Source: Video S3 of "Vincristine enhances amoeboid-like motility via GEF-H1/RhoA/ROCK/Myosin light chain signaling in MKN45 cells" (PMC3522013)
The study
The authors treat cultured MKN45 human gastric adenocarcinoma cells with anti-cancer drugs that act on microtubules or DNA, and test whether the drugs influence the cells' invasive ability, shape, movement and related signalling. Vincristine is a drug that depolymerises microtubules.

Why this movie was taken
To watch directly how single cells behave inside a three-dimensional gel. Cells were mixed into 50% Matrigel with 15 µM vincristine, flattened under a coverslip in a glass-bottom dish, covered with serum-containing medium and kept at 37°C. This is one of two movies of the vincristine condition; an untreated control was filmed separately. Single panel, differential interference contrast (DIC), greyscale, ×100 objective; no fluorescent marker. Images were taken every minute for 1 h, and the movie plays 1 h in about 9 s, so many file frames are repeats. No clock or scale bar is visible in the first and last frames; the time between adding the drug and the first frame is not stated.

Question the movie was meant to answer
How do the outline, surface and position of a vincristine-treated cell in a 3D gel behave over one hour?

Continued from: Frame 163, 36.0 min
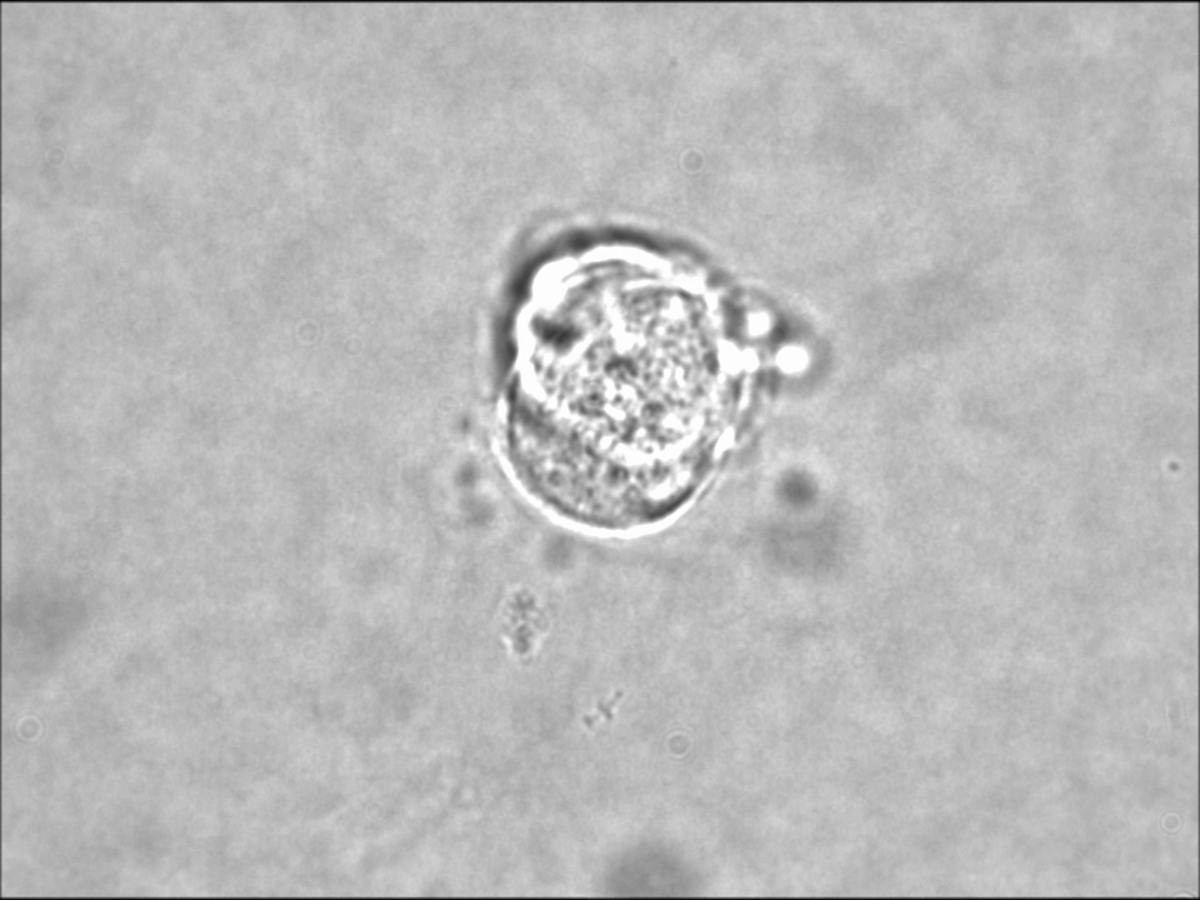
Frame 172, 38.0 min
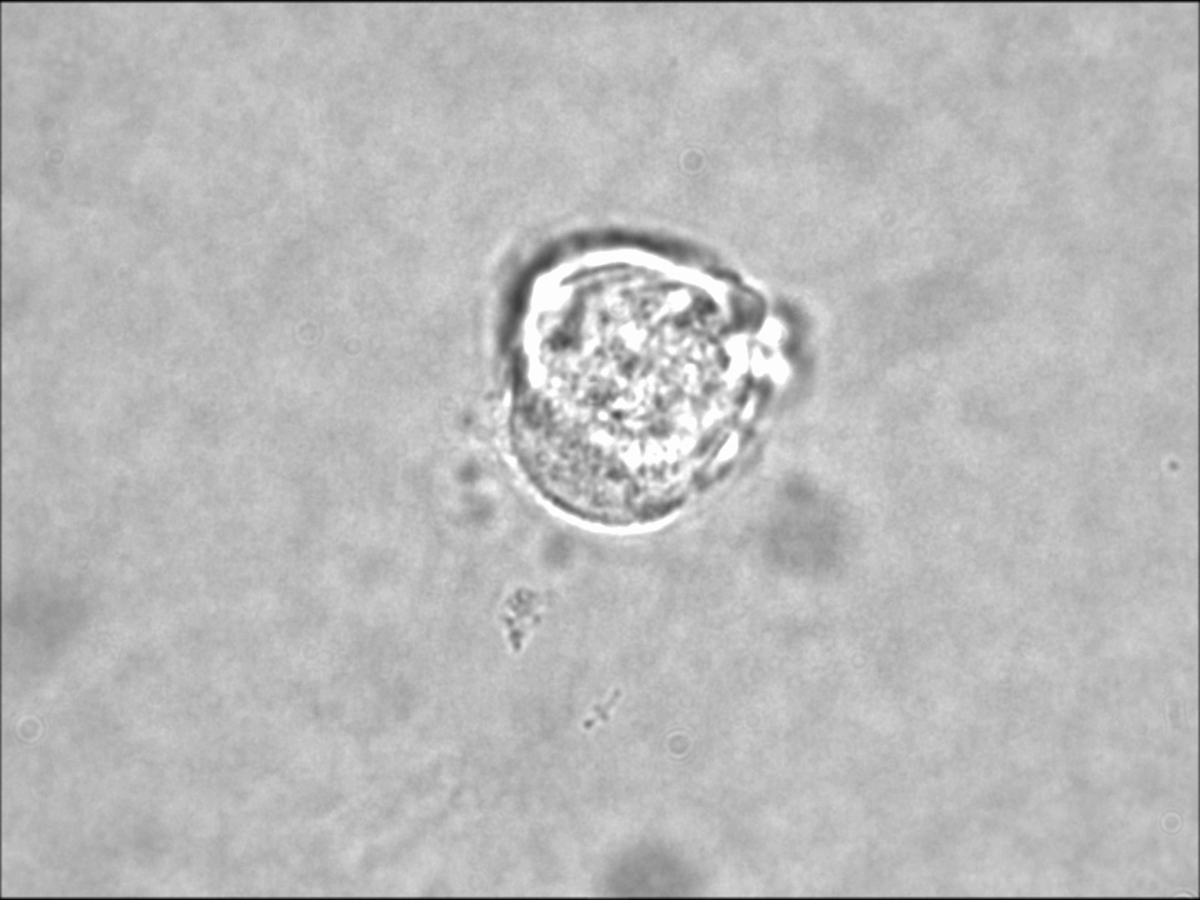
The cell has drawn in the two bead-like blebs while the flank beneath them pushed outward, so the gap closed from both sides. By about 37 min the beads had become pale, blurred lobes closer to the body. A minute later only a tight refractile clump remained against the margin, with the granule-filled edge now farther out. New cortex probably pulled the bead membrane in as cytoplasm refilled the flank, although a focus change, suggested by a nearby gel particle fading, adds to the blurring.

As the beads shrank, a clear, blunt peak rose beside them toward the former cone, and small lobes lined the thin rim on their other side. The same flank therefore keeps yielding, but now at several small sites.

The opposite margin moved in slightly as the active flank bulged, and the rounded end crept in again. The body is thus shifting sideways toward the active flank as well as toward the former cone. Each step is small, and contraction of the inactive margins could explain part of it.

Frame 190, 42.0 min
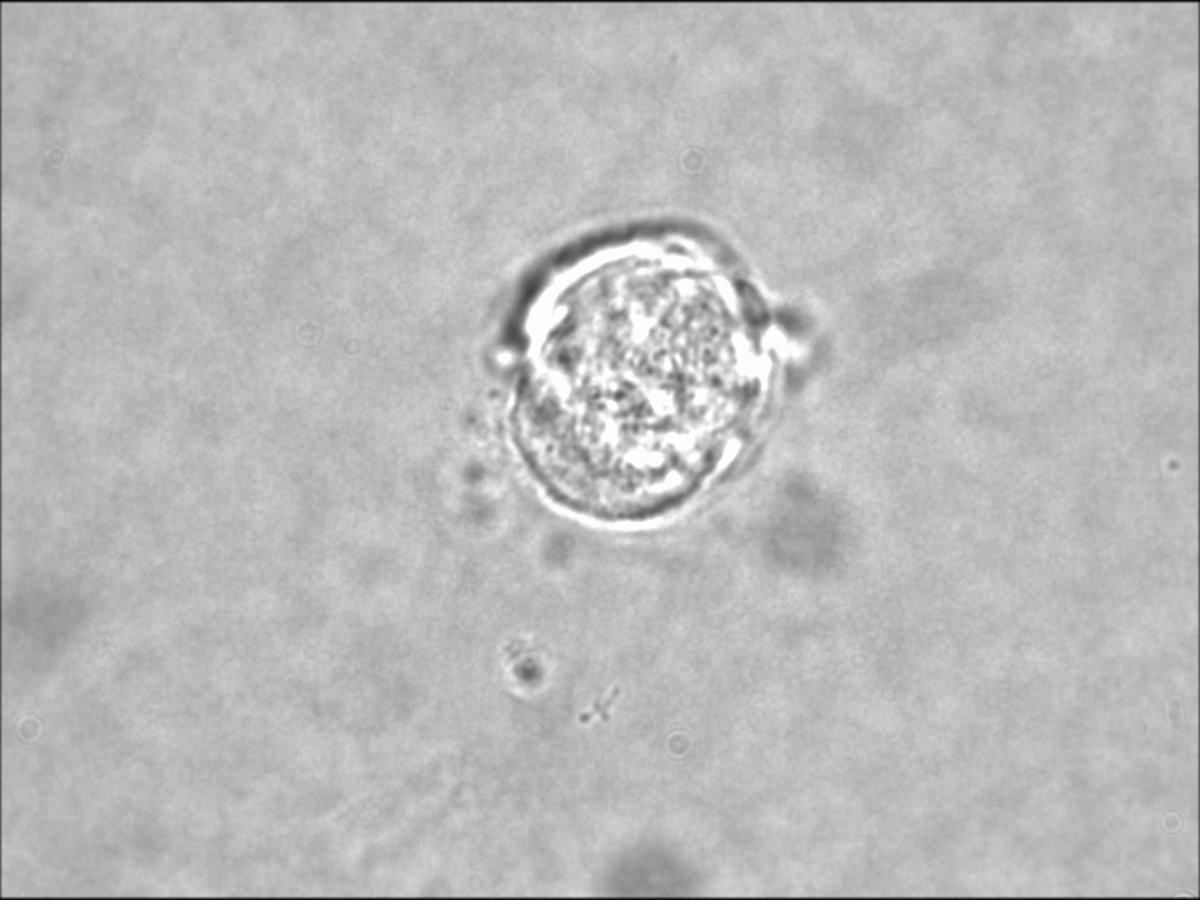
The cell keeps blebbing at the same small site on its active flank, and yields briefly elsewhere as its body rounds up. The refractile clump, which seemed nearly retracted, had pushed out as a narrow-necked bead by about 39 min. It became two smaller beads, then a single sphere at 41 min that had shrunk a minute later. Cytosol is probably escaping repeatedly through a small gap while the surrounding cortex holds, though focus changes affect the beads' apparent size.

A clear bleb also rose between this flank and the rounded end at 39 min and was gone by 40 min, a quick cycle. The peak toward the former cone flattened, and a thin-walled lobe reappeared there at 41 min before shrinking. By 42 min a small bead stood on the opposite flank, so weak sites are not restricted to one side.

The rim of lobes has smoothed, and the end that formed the cone is now broadly curved. The rounded end moved in only slightly, but the inactive flank withdrew while the active flank held its position, so the body's centre continued its slow sideways shift.

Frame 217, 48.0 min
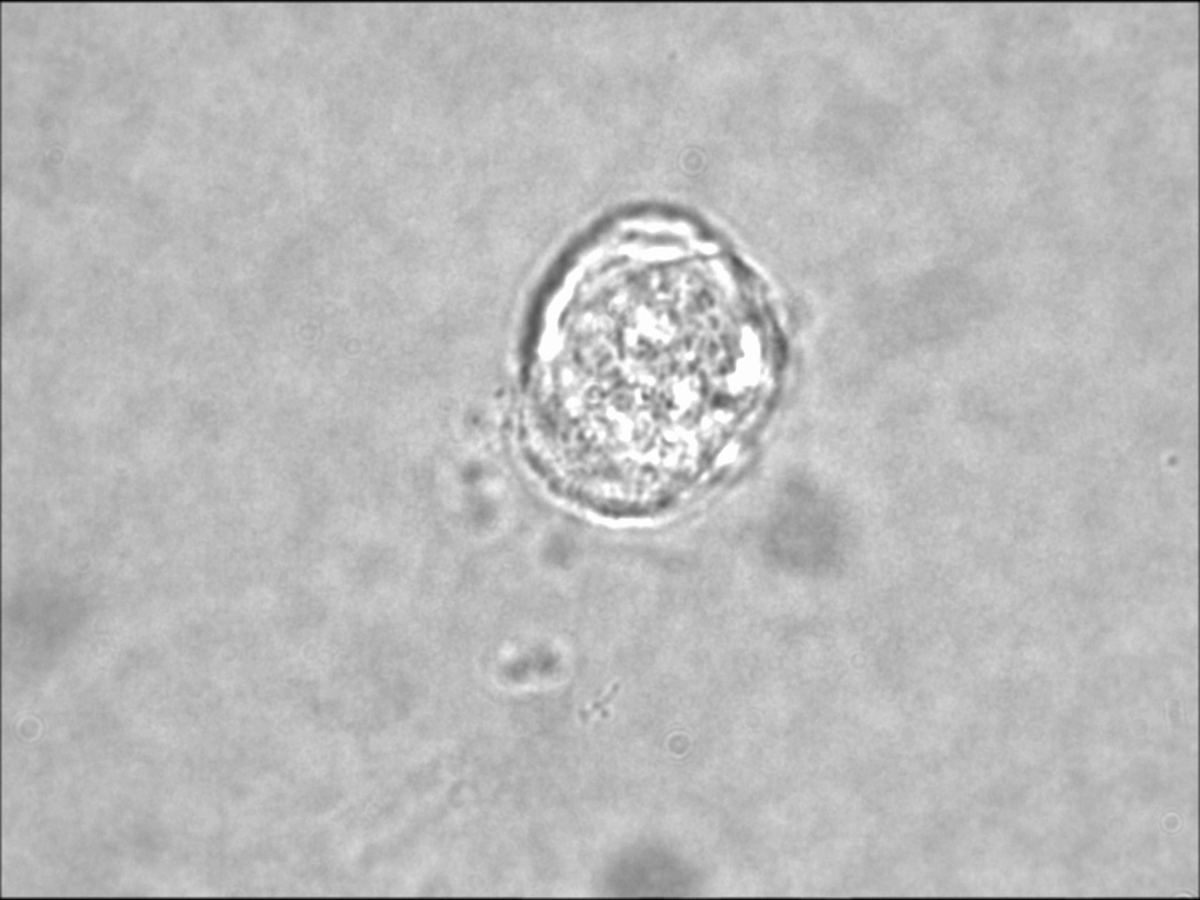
The cell has withdrawn its narrow flank blebs and moved its main protrusion back to the former cone end, as a broad, clear cap. The bead site fired twice more: it swelled into a sphere at about 43 min, collapsed to a remnant a minute later, then made a smaller bead at 45 min that was gone by 46 min. Repeated firing of so small a site fits a gap in the cortex that reseals only briefly. The small bead on the opposite flank lasted only about a minute.

As the sphere collapsed, a low peak rose at the former cone end. By 46 min it was a dome with a sharp line across its base, probably the old cortex still holding granules back. Displaced cytosol may have helped fill it, although the cortex could have yielded independently. This cap has persisted for about four minutes, longer than most flank blebs, perhaps because its wide base takes longer to pull in.

The cap has lengthened the cell into an oval. The inactive flank and the rounded end moved in a little more, so the slow shift of the body continues beneath this change of shape.

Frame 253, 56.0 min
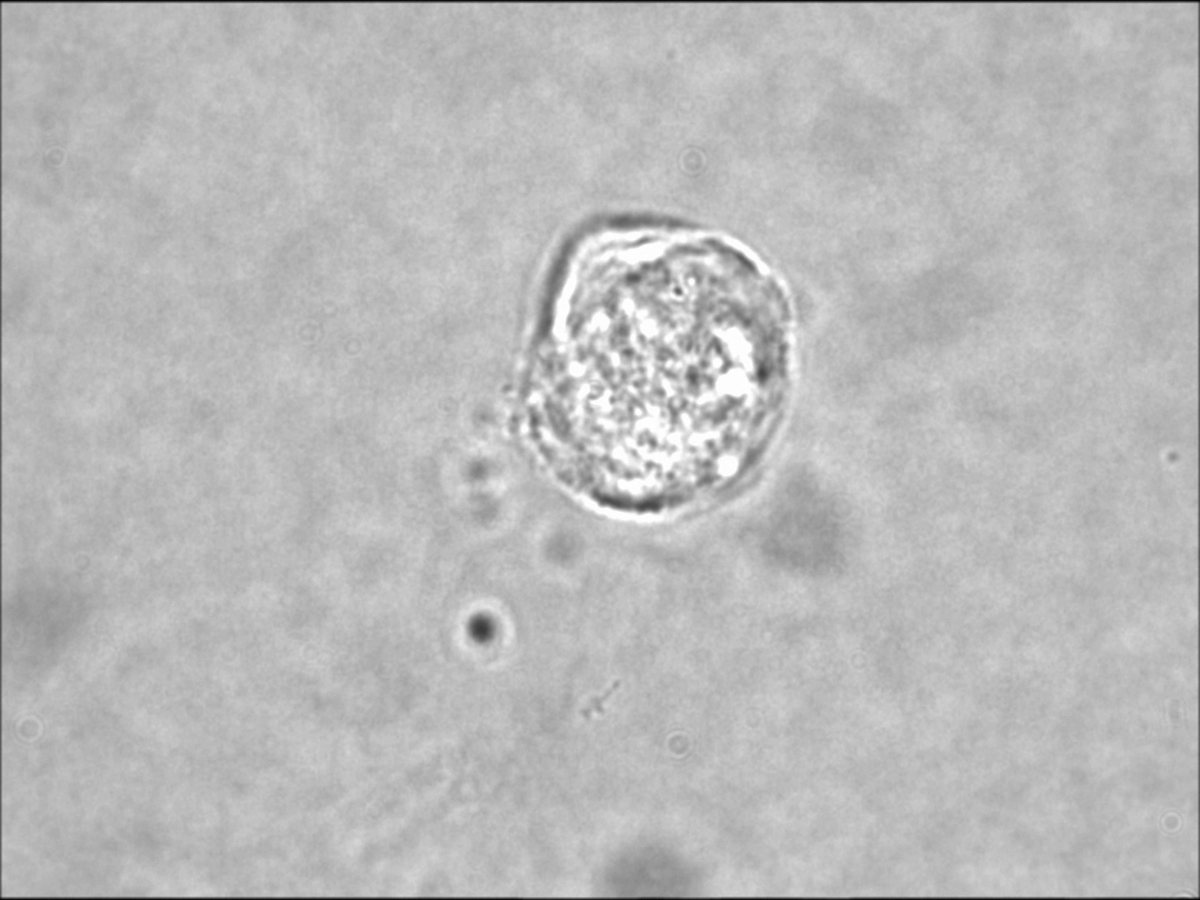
The cell is slowly pulling in its broad cap while the neighbouring shoulder swells, so its main bulge has shifted around the end instead of extending forward. A granule-poor crescent had opened along the shoulder by about 50 min, while the cap was still full. The cap was clear at about 51 min, then narrowed to a blunt, skewed peak by 52 to 53 min and a low corner by 56 min. This retraction took several minutes, much longer than the flank blebs, which supports the idea that a wide base takes longer to draw in. The shoulder rounded farther outward from about 52 min and still holds its crescent inside a smooth edge. Because the crescent opened first, the cortex there probably yielded independently; cytosol displaced from the shrinking cap may then have helped enlarge it.

The rounded end and the inactive flank moved in only slightly while the oval cell began to round again, so the body keeps most of its earlier shift but adds little to it. The loose fragment tumbled from a two-lobed to a round profile, probably end-on, so it turns freely and says nothing about traction on the gel.

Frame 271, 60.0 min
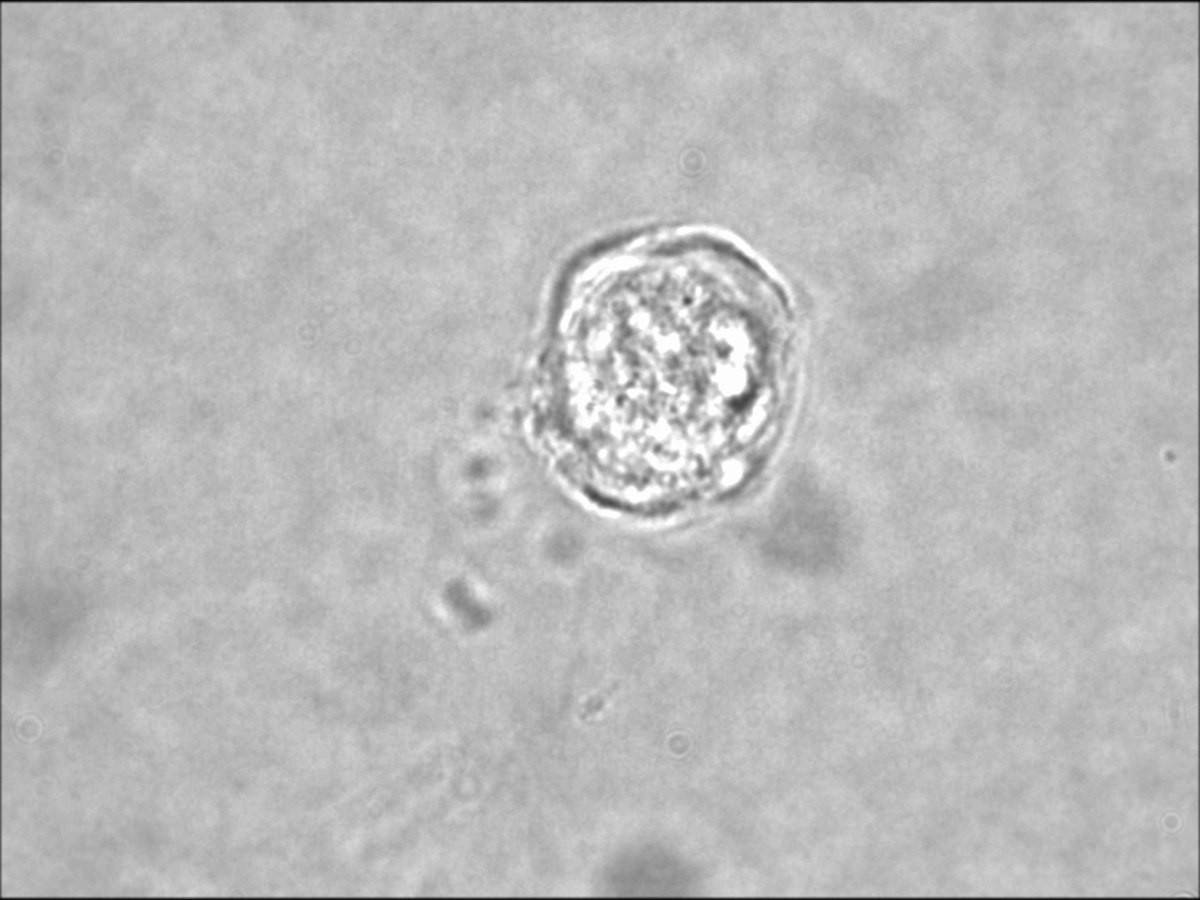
The cell has drawn in most of the corner left by its broad cap, while the neighbouring shoulder keeps a clear crescent that now reaches down the adjoining flank. The corner was nearly steady until about 59 min, then dropped by 60 min, leaving a more evenly curved end. A notch formed from about 58 min where shoulder meets flank, and the granule-filled body became rounder inside a wider clear rim. Membrane probably lifted off along a broad, shallow front as the cortex beneath contracted with its organelles, although a focus shift could widen the rim.

The rounded end stayed in place in these minutes. The loose fragment turned back to its two-lobed profile, supporting the end-on reading.

Over the hour, this cell blebbed and reshaped at several sites, and most blebs were taken back. Its body nevertheless shifted slowly, by roughly a quarter of its diameter relative to the drifting gel, mainly by withdrawing the rounded end and inactive flank while the active flank advanced much less. That fits high contractility with weak, unsteady polarity and limited grip on the gel; only a comparison with untreated cells can tie it to vincristine.

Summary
In this MKN45 cell, internal pressure pushes membrane outward where the actomyosin cortex yields. Actin and myosin probably rebuild beneath it and pull it back. At 0 min the nearly round cell carries a cluster of lobes at one end. Blebbing was clear by 2 min, then recurred at several sites. Most flank blebs rose within one frame interval and retracted in one to two minutes, close to the 10–30 s and 1–2 min reported for other cells (PMC4632591). The body narrowed into a cone by about 20–23 min, then rounded by 36 min while one flank repeatedly pushed out small blebs. A broad cap at the former cone end appeared by 46 min and retracted slowly from about 52 min, leaving a clear rim at 60 min.

Little travel shows in any one interval, but small steps add up. Between 0 and 60 min the rounded end withdrew and the body moved toward the lobed end and active flank, by roughly a quarter of its diameter after allowing for gel drift.

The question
The movie answers it clearly for surface and outline: this cell blebs throughout and alternates between round, conical and oval shapes (0, 11.1, 23.1, 36.0 and 60.0 min). For position the answer is partial. The rounded end withdraws by more than a quarter of a diameter over the hour, while the active flank ends about a tenth of a diameter beyond its starting line. Gel particles drift toward the lobed end too, but by less than a tenth. The lobed end does not advance past its original tip relative to the gel, so the body largely moved into space the lobes already occupied. Slow displacement is likely; invasive migration is not shown.

The control cell filmed separately makes thin spikes and ruffles, with no rounded blebs seen, and shifts farther, by about two-thirds of a diameter before any correction for gel drift. The other vincristine movie also shows blebs. Vincristine induces blebbing in human endothelial cells (PMC7339229). A drug effect on surface behaviour is therefore plausible, but so few cells cannot establish it.

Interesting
1. The body shifts toward the end and flank that blebbed most. Biased blebbing may ratchet it forward, or contraction of the quiet margins and shape change may carry it. I am moderately sure of the shift, unsure of the cause. Track embedded beads and the nucleus in 3D, with and without a ROCK or myosin II inhibitor.

2. Small rounded bodies lie just outside the withdrawn margin at 36.0 and 60.0 min. At least two were already beside the cell as blurs by 8 min and later drift much as the gel does; another came into view below the rounded end from about 20 min as it withdrew. They are more likely embedded debris, or material released before filming, than fragments shed during this hour. My confidence in shedding is low. Label the membrane and image in 3D; an annexin V stain would check for dying-cell fragments.

3. The broad cap outlasted the narrow flank blebs, and one flank yielded repeatedly. Wide bases may need longer to rebuild cortex, and that flank may have weak membrane–cortex attachment. Confidence is moderate for the pattern, low for the mechanism. Image LifeAct, myosin light chain and ezrin, and relate bleb width to retraction time.

